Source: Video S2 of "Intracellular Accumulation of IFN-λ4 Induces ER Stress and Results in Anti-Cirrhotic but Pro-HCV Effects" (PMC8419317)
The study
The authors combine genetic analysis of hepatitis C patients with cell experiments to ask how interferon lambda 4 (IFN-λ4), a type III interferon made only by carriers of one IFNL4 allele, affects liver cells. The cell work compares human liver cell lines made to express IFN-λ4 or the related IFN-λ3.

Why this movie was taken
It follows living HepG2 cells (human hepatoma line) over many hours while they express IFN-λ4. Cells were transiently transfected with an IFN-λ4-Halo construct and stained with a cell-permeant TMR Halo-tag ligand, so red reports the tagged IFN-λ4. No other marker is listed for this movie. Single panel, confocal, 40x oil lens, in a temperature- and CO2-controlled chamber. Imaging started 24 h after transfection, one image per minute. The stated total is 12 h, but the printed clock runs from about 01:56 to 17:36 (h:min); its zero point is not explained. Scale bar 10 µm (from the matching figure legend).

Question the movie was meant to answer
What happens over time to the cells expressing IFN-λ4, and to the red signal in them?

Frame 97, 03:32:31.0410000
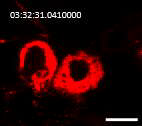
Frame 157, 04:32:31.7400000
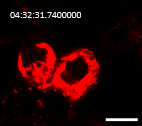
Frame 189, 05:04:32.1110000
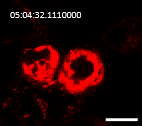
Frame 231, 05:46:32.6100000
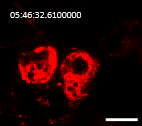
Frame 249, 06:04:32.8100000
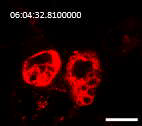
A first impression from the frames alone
IFN-λ4 layout inverts: a labelled rim around a dark hollow becomes a solid labelled body beside dark space. Seen: IFN-λ4 starts as a rim around a dark compartment. A net-like island appears in that compartment by 03:32 and grows until it is almost filled by 08:46. By 11:24 the label is a dense body of about 8-10 µm, with dim space and rim patches around it, and it ends compact without a visible central nucleus. Narrowing and refilling at 13:08-13:58 show that the compaction was not monotonic, but the hollow ring never returns over about 9 h. Inference: ER carrying retained protein may collapse into a juxtanuclear, inclusion-like mass that pushes the nucleus aside. Labelled protein entering the nucleus, or a plane that misses the nucleus, would look similar. Other work reports that IFN-λ4 is poorly secreted and retained, but that alone does not predict this compaction.

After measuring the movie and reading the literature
Interferon shell becomes solid clump in one cell
In one of two brightly labelled liver cancer cells, tagged interferon lambda 4 changes over about ten hours from a shell around a dark hollow to a solid lump, but the movie cannot show whether the protein condensed, the cell turned, or the cell was dying.

The cause cannot be settled here: there is no z-stack, DNA dye, ER or death marker, and no Halo-only movie. What is seen comes from 1 of 2 bright cells in one movie. The left cell begins as a bright shell around a dark hollow about 7 µm wide and ends as a compact bright body about 8-9 µm across. The largest labelled disc grows from 5.3 to 8.8 µm and the largest gap shrinks from 7.2 to 1.3 µm, in the same direction at four thresholds; the neighbour, measured the same way, keeps its gap.

The first reading needs correction. The net-like island appears in the lower cell beside a smooth dark oval, presumably the nucleus, which is later narrowed to a crescent. It arises as the touching right cell's footprint grows from 660 to 1102 px, while a dim neighbour is unchanged, so a sudden focus jump is unlikely but contact is plausible. A rim around dim space returns at about frames 511-660, and the mass thins and refills at 671-723.

Several results count against true condensation or against a firm account of any kind. Summed displayed red is nearly flat and clipping rises from 0.16 to 0.44 of the hull, so density is unknown. Left and right changes are coupled above chance, which allows a shared mechanical or optical cause. My own first idea of clear cell shrinkage failed: the bright-label hull falls by a third, but the low-threshold outline falls by 20%, 13% or 0% depending on threshold. Rigid rotation was not shown either.

I favour, at about 50%, reorganisation and reorientation of one overloaded rounded cell in a fixed plane. A true inclusion of retained IFN-λ4 is about 20%, and its 3.6 h persistence is its best support. Death-related condensation and slow drift are each near 12-13%; nuclear entry is unlikely.

Video 1, one dimmer-looking cell, does not repeat the event and is not a fair control. The paper uses this movie for the right cell's blebbing and rupture; the left cell is visible in Fig. 2D but not described in the text passages and legends read. By eye, the 8:34 panel matches about 06:54 of the movie. Fig. 1 has no imaging.

The nearest paper, PMC8360984, already shows IFN-λ4 retained in the ER, and inclusion formation by other misfolded secretory proteins is known. What remains new is one cell's time course with an untested cause. Z-stacks with DNA and ER markers across many cells, beside Halo-only and IFN-λ3-Halo controls, would decide.

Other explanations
1) Condensation of retained IFN-λ4 into one large ER-derived or juxtanuclear body that displaces the nucleus (about 20%). FOR: 3.6 h persistence, dense core, dim lobe beside it, IFN-λ4 retained in ER. AGAINST: clipped display, no rise in summed red, one cell, rim returns at 511-660. Untested: no ER or aggregate marker.
2) Death-related condensation alone (about 13%). FOR: neighbour ruptures at 06:38-06:40. AGAINST: no blister or rupture seen in the left cell, shape keeps changing, low-threshold outline shrinks only 0-20%. Untested: no death marker.
3) Focus or plane drift alone (about 12%). FOR: left-right coupling above null; the neighbour patch changes later, though cell movement contaminates that patch. AGAINST: the dim neighbour keeps correlation 0.90-0.92 with its earlier image through frame 95 when the island is already present, and left change is not linked to the neighbour overall (rho -0.08, null -0.31 to 0.37). A sudden jump is unlikely at island onset; slow drift is not excluded.
4) Nuclear entry of label (about 5%). AGAINST: the hollow narrows and moves and does not brighten in place. Untested: no DNA dye.
Codec flicker: two-frame changes track the empty background (rho 0.52), so short fluctuations are unsafe, but this cannot explain an hours-long trend.

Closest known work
Nearest: PMC8360984 (opened): IFN-λ4 retained in the ER of Huh7 and causing ER stress, stills. Same retention; the passages read give no shell-to-mass time course. Left as new: only that course, in one cell, cause untested.
PMC8419317 (source, opened): IFN-λ4-Halo in lysosomes, lysosomal enlargement, apoptosis; the layout change is not described.
PMC4649990 (opened): mutant Ig-μ condenses in dilated early secretory cisternae in lymphoid and HeLa cells; same general kind if this is an inclusion, with biochemistry that is lacking here.
PMC10916869 (opened): α1-antitrypsin Z accumulates in ER-derived inclusion bodies and moves live to lysosomes; different protein.
PMC8430881 (opened): ER domains up to 10 µm around plant nuclei that compact and change shape; membrane protein in plants.
PMC7961969 (opened): Halo-tagged IFNL3/4 in liver lines; passages read do not describe this layout.

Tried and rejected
- Cell shrinkage as a firm result: withdrawn. The bright-label hull falls by a third, the low-threshold outline by 0-20%.
- Rigid rotation of the late mass: not shown; orientation and shape change together.
- Splices or repeats: no zero-difference frames.
- Sudden focus jump at island onset: not supported by the neighbour patch.
- Two-frame left-right coupling (rho 0.58): not used, since raw left-right change correlates -0.05 while left tracks empty background at 0.52. Coupling at longer lags and in a check stays above null and is counted against a purely left-cell cause.
- Net signal increase: not found; clipping makes this weak.
- Late dim lobe as displaced nucleus: cannot be identified.
- Eight literature searches found no IFN-λ4 report of this layout; papers outside the open collection were not searched.

